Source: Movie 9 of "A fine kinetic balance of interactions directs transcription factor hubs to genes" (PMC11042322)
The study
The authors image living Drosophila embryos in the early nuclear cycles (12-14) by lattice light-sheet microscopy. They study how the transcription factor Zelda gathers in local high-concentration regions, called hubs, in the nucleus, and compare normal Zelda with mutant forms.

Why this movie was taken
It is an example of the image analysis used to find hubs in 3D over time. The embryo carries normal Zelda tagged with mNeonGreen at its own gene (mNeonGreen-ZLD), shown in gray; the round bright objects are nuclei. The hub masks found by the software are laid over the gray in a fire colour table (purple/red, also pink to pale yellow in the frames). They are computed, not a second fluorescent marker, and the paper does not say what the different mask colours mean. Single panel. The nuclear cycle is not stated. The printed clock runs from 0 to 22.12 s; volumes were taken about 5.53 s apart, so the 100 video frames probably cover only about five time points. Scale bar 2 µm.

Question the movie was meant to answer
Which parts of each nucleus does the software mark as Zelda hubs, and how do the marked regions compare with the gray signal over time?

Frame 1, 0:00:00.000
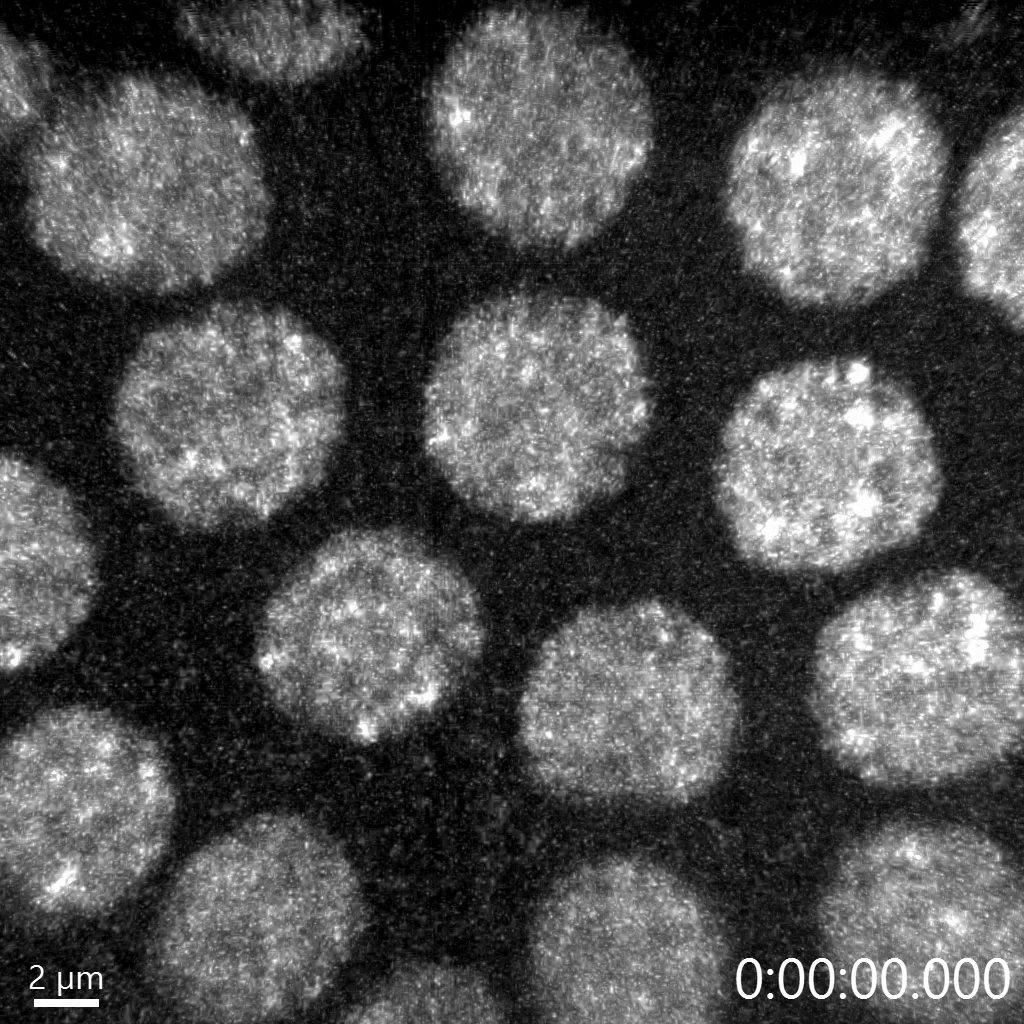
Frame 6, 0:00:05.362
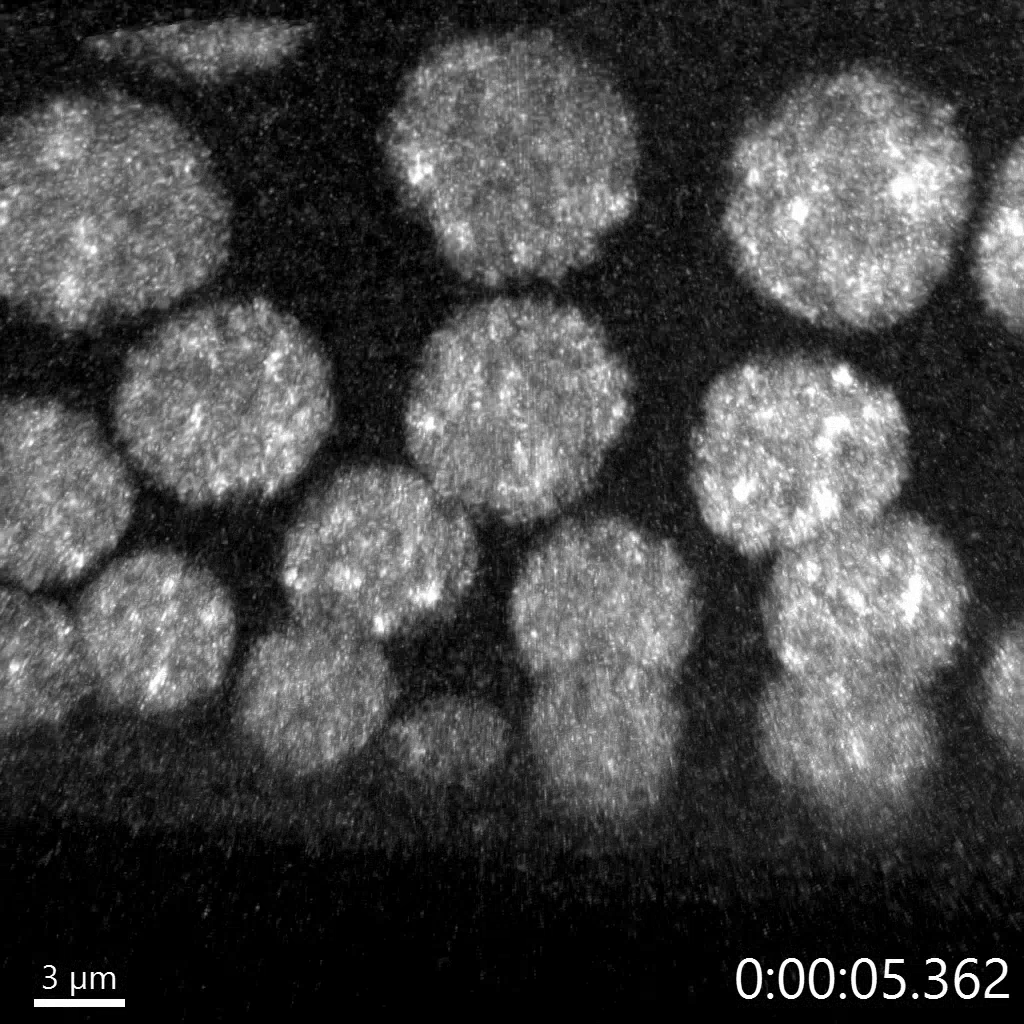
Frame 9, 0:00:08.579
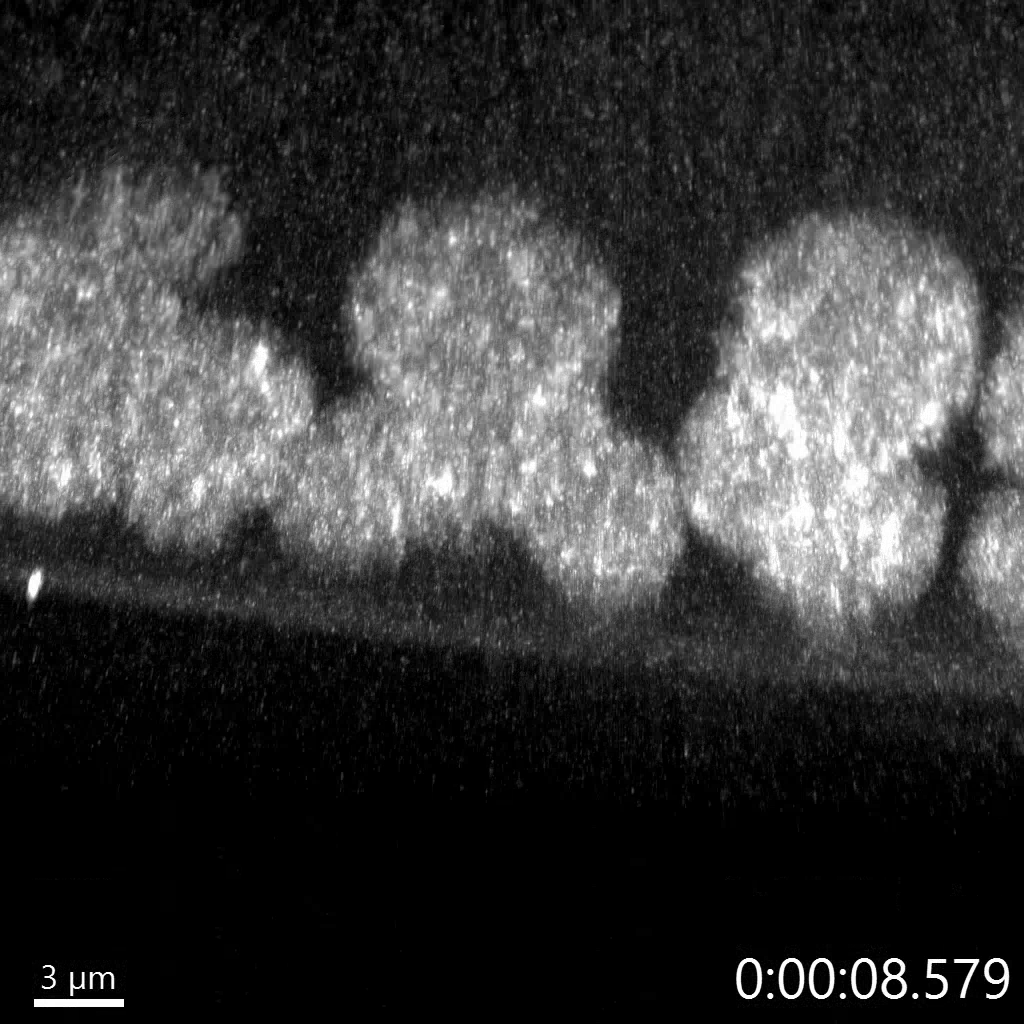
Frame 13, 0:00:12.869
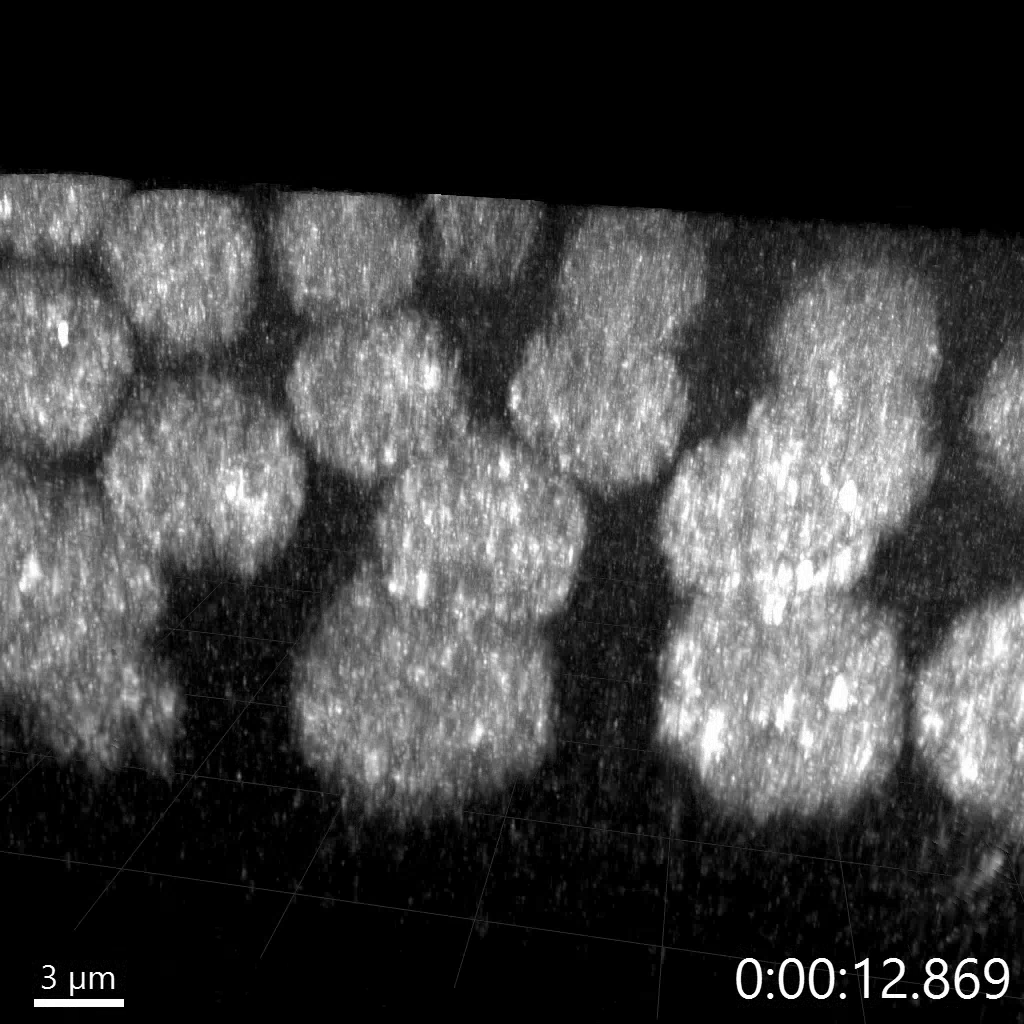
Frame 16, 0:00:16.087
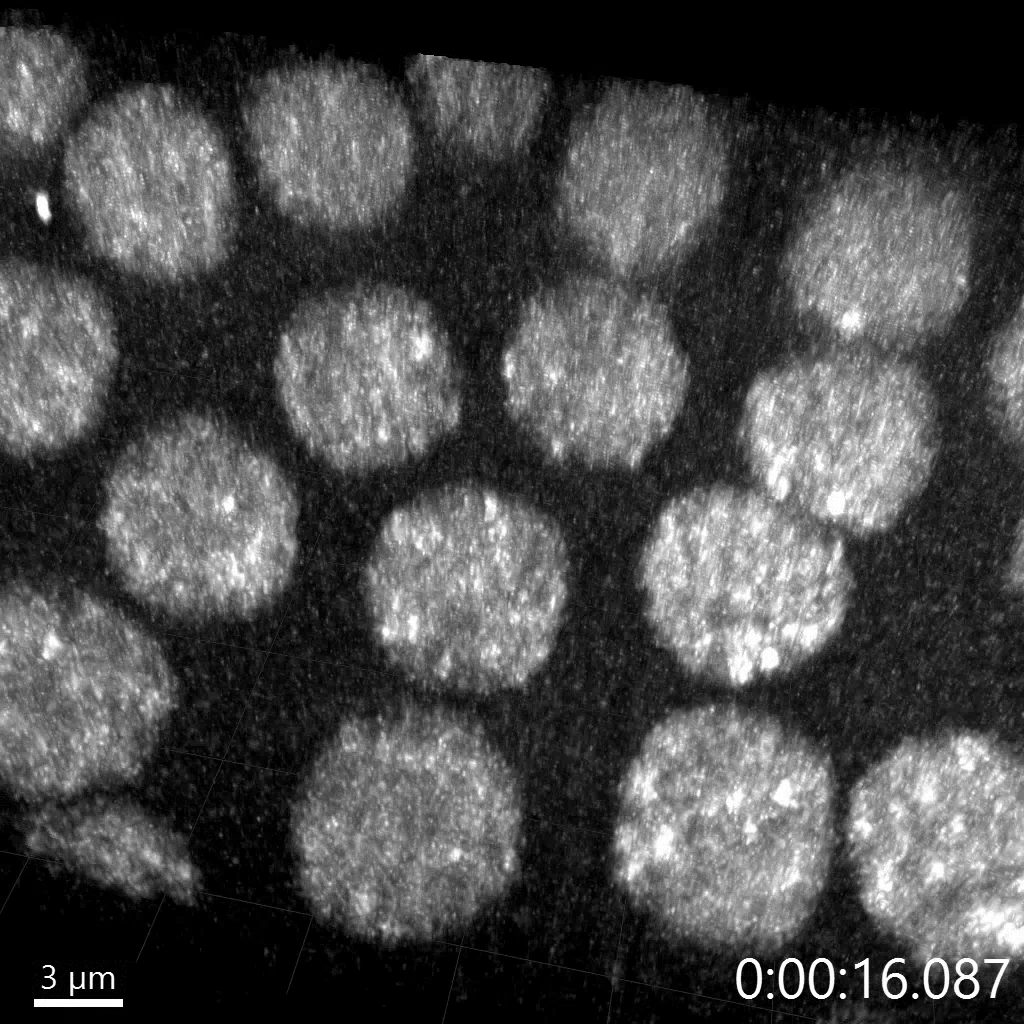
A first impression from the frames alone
One rim site seems to stay Zelda-rich, and masked, through most or all five volumes while the rest of its nucleus is re-marked. Seen: a round focus near this nucleus's rim is clear in the third and fourth volumes (frames 12-43). The tilt carries the view past edge-on to the opposite face, so the layout is mirrored top to bottom; allowing for that, the site matches the bright rim cluster in the same nucleus in frames 1-6. In the mask pass a patch covers about this place in the fourth volume (43-46), third (49-51), second (54-57) and first (58-66), and bright patches lie on the corresponding side in frame 100. Other patches in the nucleus are rebuilt at each step. Inference: two hub classes may coexist, a few durable rim sites and many short-lived interior ones, which could explain why mask overlap between volumes is only slightly above chance. In other work individual Zelda molecules stay bound for seconds, so a durable site would have to refill with new molecules. One or two lasting bright bodies per nucleus could be a repeated locus such as the histone locus body, but no marker identifies it. The match across the mirrored view was made by eye.

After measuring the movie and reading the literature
One Zelda-rich spot stays marked in five volumes
In one fly embryo nucleus, one bright spot of the gene-activating protein Zelda stays at about the same projected place for 17-22 seconds, as expected from the long-lived hubs the authors already report, but it does not show that spots near the edge last longer in general.

Zelda switches on early genes in the fly embryo and gathers in hubs. The first reader noticed one place near the rim of one nucleus that seemed to stay rich in Zelda, and marked by the software, while other marks changed.

What could not be tested comes first. The movie is a moving projection, so the same 3D position is inferred. In two of five volumes the site is seen only as mask. No marker identifies it, and exchange of molecules was not measured.

The place does recur. Six nuclear centres map from frame 42 to frame 1 as a reflection with errors up to 3 pixels. The site is 4.3 SD above its surroundings in the fourth volume and 4.1 SD in the first, though 6% of angles at that radius do as well. Masks cover 76-94% of it in five of five volumes, matched by at most one of 72 angles at any of three colour thresholds. The site was picked after looking.

It does not generalize. Among the two brightest foci of each of six nuclei, 2 of 12 have mask recurrence at p<0.05 (0.6 expected). Of 24 bright peaks in the first volume, 4 recur in the fourth at p<=0.10 (2.4 expected): 3 of 18 near the rim, 1 of 6 nearer the centre. Two brighter rim spots in the same nucleus did not clearly last, and the brightest rim focus of another nucleus was almost never masked.

Whole patterns nevertheless persist. Gray correlates at 0.24-0.48 between first and fourth volumes of the same nucleus, against 0.04 between nuclei. Masks of consecutive volumes correlate at 0.13-0.40, against 0.75-0.91 when only the camera moves and about 0-0.10 after rotation. In Movie 1, ten normal-Zelda nuclei keep correlations of 0.37-0.55 at 22 s. The rim correlates somewhat more than the interior, but projection and outline effects could do this, and the peak counts do not support it.

Two hub lifetimes within a nucleus is the source paper's own result, shown in Fig. 4 and Fig. S7, with groups near 28 s and 60-65 s. Fig. S6 and Fig. S2 do not address location. A spot lasting 17-22 s is expected in either group, and this movie is too short to say which. With molecules staying about 5 s, refilling is a reasonable inference, already proposed in 2018 (PMC6307861). A histone locus body remains untested; polymerase clusters there form without Zelda (PMC10415302).

Verdict: one recurring site, an ordinary case of reported behaviour. A durable rim class is not shown.

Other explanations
1. Chance overlap of large masks in projection: about 20%. For: 34-46% of projected area is masked; 21% of angles in B reach 0.4 coverage in all five; only 2 of 12 foci pass p<0.05. Against: gray and masks agree at this site, at three thresholds.
2. A special durable rim class with short-lived interior sites: about 6%. For: mask correlation at 17 s is 0.30 at radius 0.70-0.85 against 0.10-0.18 inside; Movie 1 is higher at the rim in 4 of 5 genotypes. Against: individual volume-0 peaks recur at p<=0.10 in 3 of 18 at radius above 0.7 and 1 of 6 nearer the centre, no difference; projection stacks fewer objects at the rim; different nuclei already share 0.06-0.09 there; delta-IDR/+ shows no rim excess.
3. Histone locus body: about 5%, untested, no marker. RNA polymerase II clusters at these bodies form without Zelda (PMC10415302).
4. Camera or mirroring error: about 3%.
5. Frozen or repeated frames: rejected; masks change at each volume boundary.

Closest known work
Nearest: PMC11042322 (source, opened): two hub lifetimes in one nucleus, measured on many embryos. Left as new: nothing firm; only an unestablished rim preference.
PMC6307861 (opened): Zelda hubs "persist for highly variable amounts of time" and exchange molecules; no site followed this way.
PMC6281682 (opened): Zelda hubs have a diversity of sizes and lifetimes, binding lasts seconds.
PMC10415302 (opened): most Zelda clusters unstable and hard to track; polymerase clusters at two histone locus bodies do not need Zelda.
PMC12026892 (opened): Dorsal hubs longer-lived at snail than at other genes; different factor, labelled genes.

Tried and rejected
Needed but impossible here: registration of raw 3D volumes, a locus marker, bleaching. Focus-by-focus scores in Movie 1: interior values near 0.95 are unsafe, because radial-median subtraction leaves false central peaks and the angle null includes the site; I used annulus correlations. Gray under masks correlated only 0.44-0.61 with true gray, so was not used. Movie 6: nuclei too small to follow foci. Searches for a Zelda and histone locus body link gave no direct result. The general claim that rim foci are durable was tested and not supported.

